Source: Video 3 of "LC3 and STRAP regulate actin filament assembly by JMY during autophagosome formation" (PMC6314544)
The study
The authors use live imaging of cultured human U2OS cells, knockout lines and purified proteins to ask how JMY, a protein that promotes actin filament assembly, is regulated in the cytoplasm. STRAP is a JMY-binding protein known mainly from work on JMY's role in the nucleus; LC3 is an autophagosome protein.

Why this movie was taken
It is one of the two-protein experiments, in which JMY is expressed with a single partner at a time, here STRAP; a separate movie pairs JMY with LC3. The cell expresses JMY-mGFP (green) and STRAP-mCherry (red); overlap appears yellow. There is no actin or LC3 marker. Single merged panel, spinning-disk confocal, 37°C, one frame per second, printed clock 0 to 59 s. Scale bar 5 µm. White arrowheads are drawn on some frames; the available text does not say what they mark, nor clearly whether this cell was fed or starved.

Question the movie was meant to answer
Where are JMY and STRAP in the cell relative to each other, and how do the structures carrying them behave over one minute?

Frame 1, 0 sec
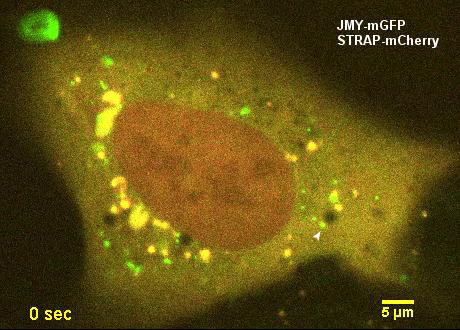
JMY builds actin filaments: in other work its WH2 domains nucleate them directly and it also activates the Arp2/3 complex. In the cytoplasm, that activity can shape or propel membranes, including autophagosomes, which can recruit JMY through LC3 (PMC4532831). In the nucleus, JMY works with STRAP and p300 in the p53 stress response. The experiment asks whether STRAP also accompanies JMY in the cytoplasm, and whether structures carrying both behave differently from those carrying JMY alone.

At the start, this U2OS cell holds both proteins in a diffuse cytoplasmic pool. Its nucleus contains STRAP at about the cytoplasmic level but much less JMY. The cell also concentrates both proteins in large, sometimes clustered bodies hugging the nucleus, mostly along one side. Smaller puncta are of two kinds: some contain JMY with little STRAP, including the one by the arrowhead, next to a round compartment that excludes both proteins, while many others contain both. STRAP is therefore a common but not obligatory companion at JMY sites.

Without an LC3 or membrane marker, the shared bodies could be autophagic or endolysosomal compartments, or assemblies promoted by overexpression. Overlap at this resolution does not prove binding, and actin activity cannot be seen directly. One still frame cannot show which structures move.

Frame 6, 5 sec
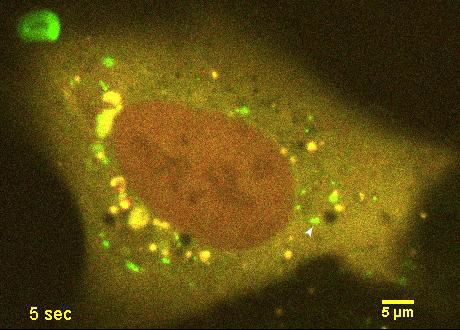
The small carriers are mobile, while the large JMY/STRAP bodies beside the nucleus hold position and shape, perhaps because they are too bulky or too well anchored to travel. The arrowhead tracks a JMY-rich punctum that shifts toward the nucleus, away from the round excluded compartment, by about 1 µm. It meets a neighbouring JMY punctum, and the two now look like one elongated structure, which could be docking, fusion or unresolved overlap.

Mobility is not limited to JMY-only puncta. Two touching bodies at the nuclear rim that carry both proteins separate from roughly 1 to 2 µm, mostly in the first 3 s. Farther out, a small curved patch carrying both proteins moves about 1 µm toward the periphery together with a small dark compartment on its inner side; it probably sits on the rim of a vesicle whose lumen excludes both proteins. STRAP therefore does not by itself immobilise a carrier; size may matter too.

These short, differently directed steps fit motor transport, actin-driven pushing or confined diffusion. With no actin marker and no comet tail apparent, the movement cannot yet be credited to JMY's actin assembly.

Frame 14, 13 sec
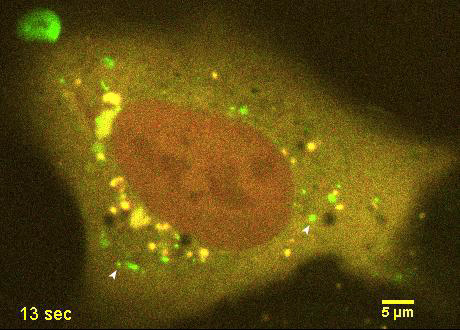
The cell's JMY carriers are now meeting, while the large perinuclear JMY/STRAP bodies stay put. Farther out, the small patch carrying both proteins hardly moves until about 10 s. It then covers roughly 2 µm outward in about 3 s and reaches a nearly stationary JMY-rich punctum, where the two overlap. So sharp a start suggests directed movement, and the speed is well within the range of microtubule motors in other cells. Actin-driven pushing remains possible. The overlap could be docking, fusion or a close pass, and the mover carries STRAP, again showing that STRAP does not prevent transport.

The first arrowheaded structure becomes compact and rounded, moving well under 1 µm; this favours docking or fusion, though an elongated object turning end-on would look similar. A second arrowhead marks a small JMY punctum that becomes visible at 8 s, already about 1.5 µm from the near end of an elongated JMY structure, and stays 1 to 1.5 µm from it. No neck or contact between them is seen, so it most likely entered the focal plane; nothing shows that it pinched off.

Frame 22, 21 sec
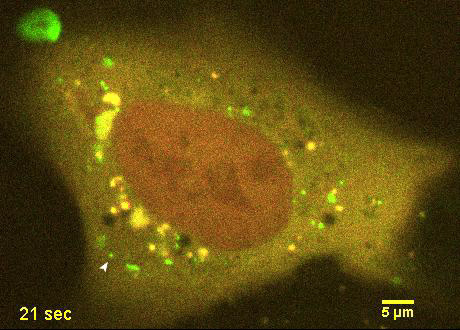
The JMY carriers' meetings are proving reversible. The rounded JMY structure near the round excluded compartment keeps its place until about 18 s, then resolves by 20 to 21 s into two JMY puncta roughly 1.3 µm apart, one of them closer to that compartment. This weakens my earlier leaning toward fusion: temporary docking or unresolved overlap now fits better, although fusion followed by fission cannot be excluded. Farther out, the pair that met around 13 s also comes apart, leaving a STRAP-containing patch beside a JMY-rich punctum about 1 µm away. Their distinct compositions suggest that they touched or passed without mixing.

At the cell's other side, the small JMY punctum that came into view at 8 s now moves away from the nearly stationary elongated structure, travelling about 2 µm in 8 s. This gradual, outward drift could be slow transport or actin-driven pushing; without an actin marker, neither can be singled out. The large perinuclear JMY/STRAP bodies remain in place, while a smaller mixed punctum near the nucleus shifts about 1 µm.

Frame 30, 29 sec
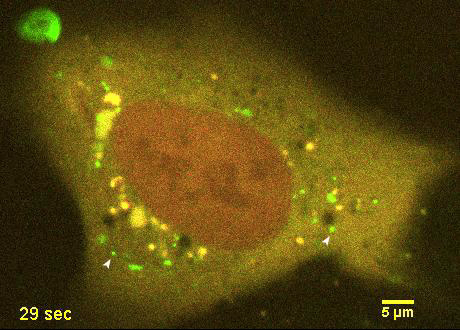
The cell now moves one JMY punctum along the margin of the round excluded compartment, suggesting that it is tethered to that surface or guided by tracks beside it. The newly arrowheaded member of the pair shifts steadily, about 1.9 µm in 8 s, staying close to the compartment's edge while its partner lags, so their gap grows from about 1.3 to 3 µm. The slow, curved path could reflect actin pushing, a slow motor or passive sliding; no comet tail is visible.

Two mixed carriers also move. One near the nucleus runs nearly 2 µm in the first 3 s, then stops, which favours intermittent motor transport. Farther out, the mixed patch on the small dark compartment turns back after about 24 s and travels a little over 2 µm inward at about 0.3 µm/s, leaving its JMY-rich neighbour behind. STRAP rides on both.

The JMY punctum that drifted away from the elongated structure almost halts. At the end of the perinuclear cluster, a JMY-rich punctum that has flanked a STRAP-containing body since the start moves clear of it by about 25 s, so it emerges from overlap instead of newly forming. The largest shared bodies stay put.

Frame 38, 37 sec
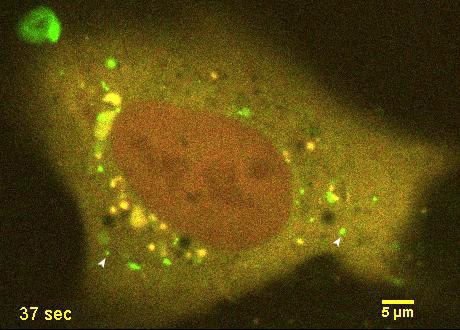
The cell now carries the arrowheaded JMY punctum past the round excluded compartment instead of around it. This weakens my suggestion that it was tethered to that surface. It advances about 1.7 µm in 8 s, at nearly the same slow pace as before, and its gap from the compartment's edge widens from about 1 to 2 µm. Such persistence fits poorly with free diffusion, but slow motor transport, actin pushing or local cytoplasmic drag could all produce it.

Several carriers gather at a larger, nearly stationary JMY-rich structure that already bears one mixed punctum. A second mixed punctum closes on it, mostly between 33 and 36 s, yet its STRAP-rich part remains distinguishable, so docking is better supported than mixing. A small JMY punctum that has hovered nearby since the start also approaches and touches it from about 34 s, while the mixed patch on its dark compartment keeps moving inward toward the same site.

At the cell's other side, the arrowheaded JMY punctum resumes its outward drift after about 32 s, covering roughly 1 µm. The JMY-rich punctum at the end of the perinuclear cluster separates further from its STRAP-containing neighbour, to about 2 µm. The large shared bodies still hold position.

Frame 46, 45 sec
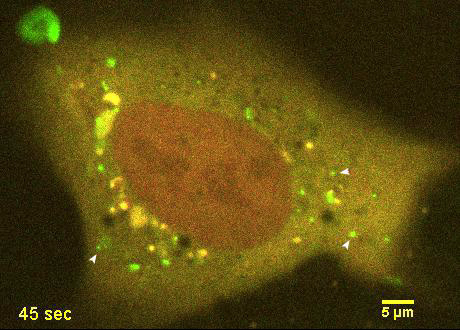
The cell now sends a third STRAP-poor JMY punctum, newly arrowheaded, away from the mixed structure it had recently touched. It rests at that structure's end until about 41 s, then moves roughly 1.5 µm away in 4 s. Because it was a separate punctum beside this structure before contact, this looks like undocking, not pinching off. Meanwhile the STRAP-bearing patch and its dark compartment arrive at the same structure by about 42 s, where the patch forms an arc around the dark lumen. It has come nearly 5 µm in 18 s, about 0.26 µm/s.

The other two arrowheaded puncta each travel about 1.8 µm outward, and the one past the excluded compartment has kept near 0.2 µm/s for some 24 s. That is close to the 0.28 µm/s of actin-comet-driven Listeria (PMC3236215) and to the roughly 0.24 µm/s of a JMY punctum leading an actin tail in this study's companion movie with an actin marker. JMY-driven pushing is therefore plausible here, but no actin is labelled. Since the STRAP-bearing patch moved as fast, this pace is not confined to STRAP-poor carriers.

From the cell margin, a faint JMY punctum drifts inward, toward the outgoing one. The large shared bodies remain in place.

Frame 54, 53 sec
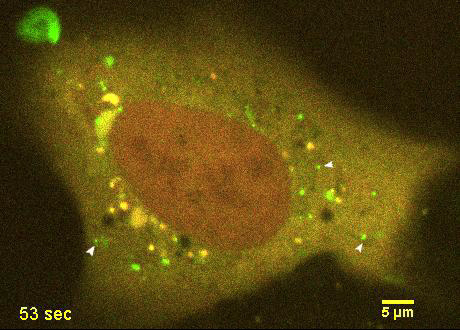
The cell now stretches a STRAP-poor JMY structure at the nuclear rim: it lengthens from about 2 to 3.5 µm, thins and ends in a brighter punctum. This suggests a deformable membrane tubule pulled by a motor or pushed out by JMY-nucleated actin, as JMY's relative WHAMM promotes tubules on autolysosomes (PMC6697732), although closely spaced puncta drawing apart could look similar.

Along the same rim, the mixed pair that separated in the first seconds, and had since come together into one elongated body, resolves again into two puncta roughly 2.5 µm apart, so reversible contact also occurs with STRAP present.

The three arrowheaded JMY puncta behave differently. The one beyond the excluded compartment keeps near 0.2 µm/s, extending its steady run to about 32 s. The newest covers about 2.6 µm toward the nucleus, mostly between 46 and 50 s, then stops, a run-and-pause pattern more suggestive of motor transport. The third, across the cell, drifts about 1 µm. One mechanism may therefore not move them all.

The JMY punctum that left the perinuclear cluster blurs and fades by about 52 s, probably leaving focus. The mixed punctum and the STRAP-bearing patch both remain at the JMY-rich body, and the large perinuclear bodies hold position.

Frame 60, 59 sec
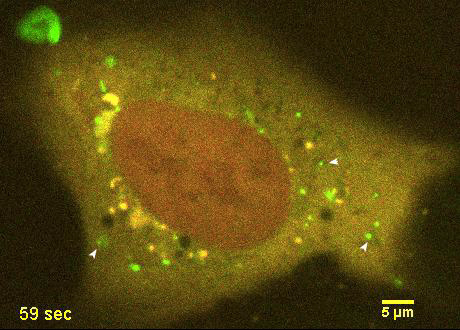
The cell seems to have let the end of its stretched JMY structure at the nuclear rim go: the terminal punctum moves about 1.6 µm farther along the rim, and by 59 s a gap separates it from the dimmer body left behind. Tubule fission, to which JMY-built actin could contribute, fits, but so do touching puncta drawing apart or a connection leaving focus.

The long-running JMY punctum slows to about 0.13 µm/s as it meets the JMY punctum that had drifted in from the cell margin. That one brightens and turns aside, moving nearly 2 µm past it, so the cell carries similar JMY puncta in opposing directions through the same region. The one that had run toward the nucleus edges back less than 1 µm. Across the cell, the third hardly moves and dims against a fainter JMY patch, by contact or defocus, so its outward drift has ended.

The mixed punctum stays against its JMY-rich neighbour, and the large JMY/STRAP bodies remain beside the nucleus. Over the minute, STRAP-poor JMY puncta account for all the marked travellers, yet a STRAP-bearing patch also crossed nearly 5 µm. STRAP thus marks the bulky, static structures without being sufficient to immobilise a carrier; whether it restrains JMY's actin activity remains untested here.

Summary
JMY can nucleate actin filaments and activate Arp2/3; STRAP is its partner in nuclear stress signalling. Throughout this minute, the cell keeps both proteins diffuse in the cytoplasm, while its nucleus holds STRAP but relatively little JMY. It also concentrates them together in large perinuclear bodies that stay in place from 0 to 59 s, while smaller puncta, some STRAP-poor and some mixed, move, meet and separate.

One JMY pair overlaps from about 5 s and resolves by 20 to 21 s. From 21 to 53 s, one member travels at about 0.2 µm/s past a round excluded compartment, then slows beside a JMY punctum coming the other way. Another, separate from the start, touches a mixed structure from about 34 s, leaves it at 41 s, runs toward the nucleus between 46 and 50 s, and pauses. A third comes into view at 8 s and drifts outward with pauses until about 53 s. A fourth moves clear of a perinuclear body after 24 s. STRAP-bearing carriers travel too: one runs at 21 to 24 s, and a patch on a small dark compartment moves outward at 10 to 13 s, then nearly 5 µm inward at about 0.26 µm/s between 24 and 42 s.

Motors or JMY-driven actin pushing could explain different movements. The movie shows neither directly, and it cannot identify the membranes involved.

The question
The movie answers partly. It clearly shows that JMY and STRAP overlap in large, nearly immobile perinuclear bodies (0, 29 and 59 s) and that many small JMY puncta contain little visible STRAP. The marked travellers are STRAP-poor (13, 29, 45 and 59 s), but the association between low STRAP and movement is weak: among 43 trackable bodies, STRAP-poor ones shifted a median of about 0.36 µm in 8 s and mixed ones about 0.21 µm, with wide overlap. Some JMY-rich structures stay still, and a mixed patch made one of the longest journeys (24 to 42 s). Size, anchoring or cargo could explain the difference. Overlap does not prove binding, and one overexpressing cell of unclear nutritional state cannot show whether STRAP restrains JMY's actin activity or affects autophagosomes.

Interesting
1. JMY-rich patches sit at the edges of a large shared body (29, 45 and 59 s). The body may have distinct domains, or separate JMY carriers may be docked there. The patches are fairly clear, though signal near display saturation hides them early in the movie. Super-resolution imaging with membrane and LC3 markers, using endogenously tagged proteins, would test this.

2. Carriers show both steady slow travel (a JMY punctum at 21 to 53 s, a STRAP-bearing patch at 24 to 42 s) and run-and-pause motion (46 to 53 s). The slow pace matches a JMY punctum that leads an actin tail at about 0.24 µm/s in this study's companion movie with an actin marker. Two transport mechanisms are possible; confidence is moderate for the motions and low for the mechanisms. Actin and microtubule markers, acute Arp2/3 inhibition, nocodazole, and JMY mutants lacking actin-assembly activity expressed in knockout cells could separate them.

3. A JMY structure at the nuclear rim lengthens by 53 s, and a gap separates its terminal punctum by 59 s. This may be tubule fission, but confidence is low because neighbouring puncta or focus changes could mimic it. Fast volumetric imaging with a membrane dye and an actin probe could show whether one membrane is stretched and cut.

